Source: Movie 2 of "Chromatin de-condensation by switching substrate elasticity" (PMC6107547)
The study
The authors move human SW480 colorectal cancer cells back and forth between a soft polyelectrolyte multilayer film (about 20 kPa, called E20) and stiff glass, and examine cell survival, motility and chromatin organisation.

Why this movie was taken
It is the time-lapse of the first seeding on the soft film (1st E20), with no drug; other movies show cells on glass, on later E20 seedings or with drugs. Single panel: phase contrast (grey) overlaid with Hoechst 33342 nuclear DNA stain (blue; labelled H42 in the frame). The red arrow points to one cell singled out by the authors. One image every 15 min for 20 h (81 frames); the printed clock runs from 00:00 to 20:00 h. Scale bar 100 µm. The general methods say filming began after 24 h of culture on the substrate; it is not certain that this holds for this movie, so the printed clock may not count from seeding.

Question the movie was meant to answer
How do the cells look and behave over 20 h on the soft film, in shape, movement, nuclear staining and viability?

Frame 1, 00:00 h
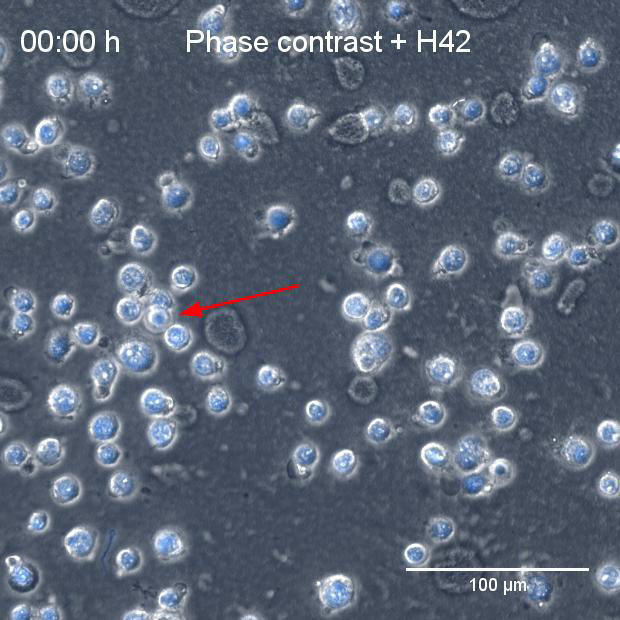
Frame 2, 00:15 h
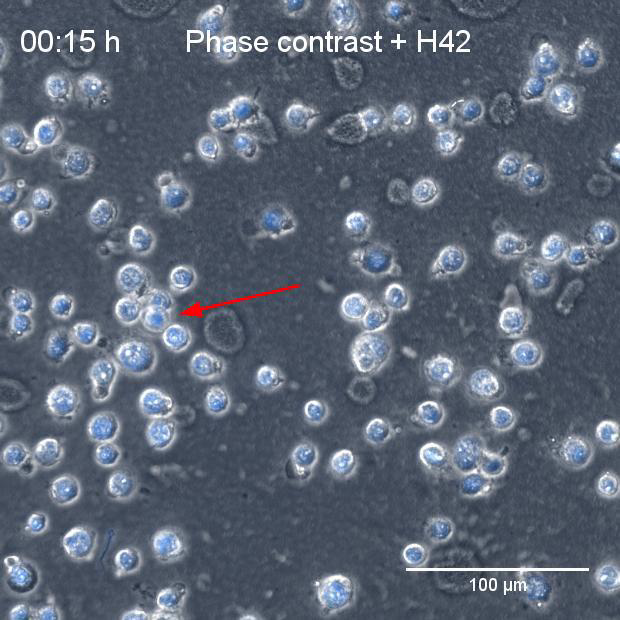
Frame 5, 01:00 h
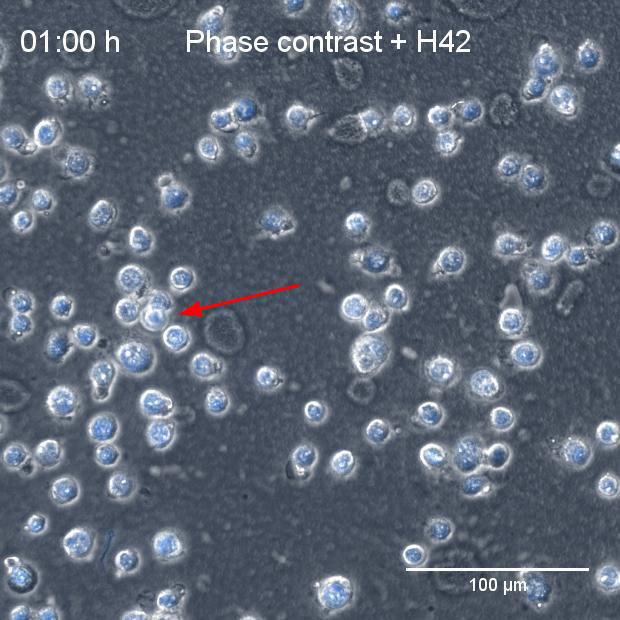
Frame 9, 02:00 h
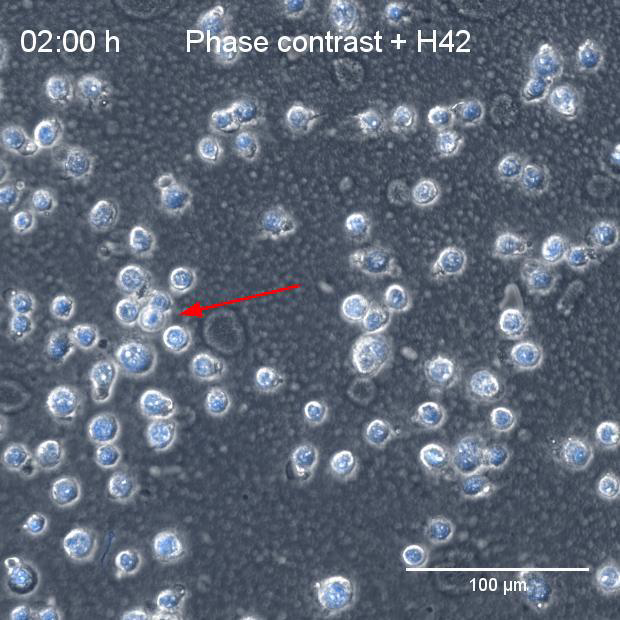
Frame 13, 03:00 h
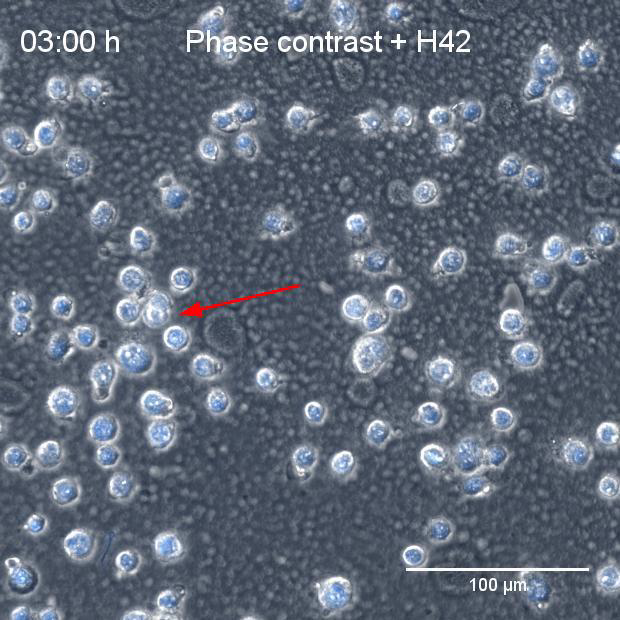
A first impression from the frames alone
All visible deaths fall in the first 75 minutes, as if triggered by the start of imaging. Four cells collapse between 00:15 and 01:15, then no clear collapse is seen for almost 19 h. If death were a slow effect of the film after a long culture, such a tight cluster at the start would be a coincidence, unless these were the last of a dying wave. Established knowledge: Hoechst with violet or ultraviolet excitation can be phototoxic, and moving a dish to the stage adds thermal and pH stress. Inference: the filming may have killed most of the remaining live cells, so the movie may overstate death on E20. The arrowed cell, which stays active through the same exposures, argues against a uniformly lethal dose.

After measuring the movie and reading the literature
Last few live cells die as filming begins
On the soft film almost every cell is already still when the movie opens, and four of the five clearly moving cells collapse within about 75 minutes; this could be the end of the early death wave the authors describe or a push from the start of filming, and no control tells the two apart.

The decisive controls are missing: no available movie shows untreated cells on first soft contact without Hoechst, without excitation, or in a second field. The cause of the early deaths is therefore untested.

What is seen is sound but small. Of 98 segmented nuclear objects in one field, five belong to strongly moving cells, and four of these five collapse by 01:15. Their smooth nuclei turn grainy and movement, 6 to 36 times the median at its peak, falls to background. The fifth, the authors' arrowed survivor, moves throughout. Two other nuclei may also have turned grainy in the first 30 minutes, and four objects flicker weakly later without collapsing. So 'four' is a minimum, 'five alive' counts only strong movers, and the quiet 19 hours mostly mean that hardly any mover was left. Death is judged by shape; there is no death dye. Drift, focus and stain changes do not produce the collapses.

The paper already reports the early death itself: cells 'massively died during the initial hours' by lysis, citing this movie. Unfilmed dishes are 93% necrotic at 24 h, so filming is not needed for most of the death. In five other movies with the same stated protocol, 3 of 257 initially active cells stop for good after the first 75 minutes, though one cell bursts early on the second soft seeding. These are adapted, drug-treated or glass-grown cells and do not show how film-weakened cells respond.

The clock decides between readings and is unknown. If filming began two to three hours after contact, four deaths in five are expected (0.82-0.55 in a constant-hazard model); after the stated 24 h they are not (0.002). That model fails for the arrowed cell under an early start, so a resistant minority must be assumed. Against the wave reading, 5 of 98 strong movers fits the unfilmed 7% survival, but 1 of 98 afterwards is low (P=0.007), and drift and stain settle in the same first hour. Hoechst and near-ultraviolet light are known concerns, although Hoechst-imaged neurons survived six hours.

I favour the tail of the film-induced wave at about 60%, with stress from the start of filming at about 33%. The early deaths are in the source paper; what remains is a caution about one field. Unfilmed and phase-only fields of the same dish would settle it.

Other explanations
(1) Start-of-filming stress (light plus Hoechst, or transfer, heat, pH) killing film-weakened cells, about 33%. For: changes start in the first interval; drift and H42 settle over the same hour; 24 h stated pre-culture; 5 of 98 strong movers fits 7% unfilmed survival, 1 of 98 does not (motion is not the dye assay, one field); 2 ug/mL Hoechst is well above the 8 ng/mL recommended, for 4x objectives only, in PMC11468280. Against: other movies largely survive, the arrowed cell survives 81 exposures. Unmatched controls cannot exclude sensitivity of weakened cells. Light and handling are not separable; collapse after one or two exposures hints at handling (inference). (2) Chance in one small field, about 6%. (3) Focus, drift or display artefact, under 1%: quiet neighbours do not change.

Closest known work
Nearest: PMC6107547 (source, opened). Same: rapid lytic death of SW480 on first E20 contact, with this movie cited. Different: no tie to the start of imaging. What is left as new is only the untested caution that filming may have hastened the last deaths, and the conflict between 'initial hours' and '24 h'. PMC3805547 (opened, passages): same film family; HCoEpiC lysed 112 of 112 on E50 and massive SW480 death on E0, while SW480 is said to resist E20; no filming test. PMC11468280 (opened, passages): Hoechst dose toxicity and the phototoxicity caution, other cells. PMC3599614 (opened, passages): Hoechst-imaged neurons viable for at least 6 h, against general acute lethality. PMC8718804 and PMC12738901: abstract openings only.

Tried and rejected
Focus, drift or splice artefact. Late collapses hidden among quiet cells: 2 late events were debris or streaks and 8 further flagged objects were checked in a montage; 0 of 8 collapses after frame 7, 4 of 8 have weak late flicker, and 2 of 8 may be extra early deaths. Background granularity as the trigger: it rises mostly after the collapses. Uniformly lethal light dose: excluded by the arrowed cell and the other movies. The cross-movie threshold is coarse and used only as such.

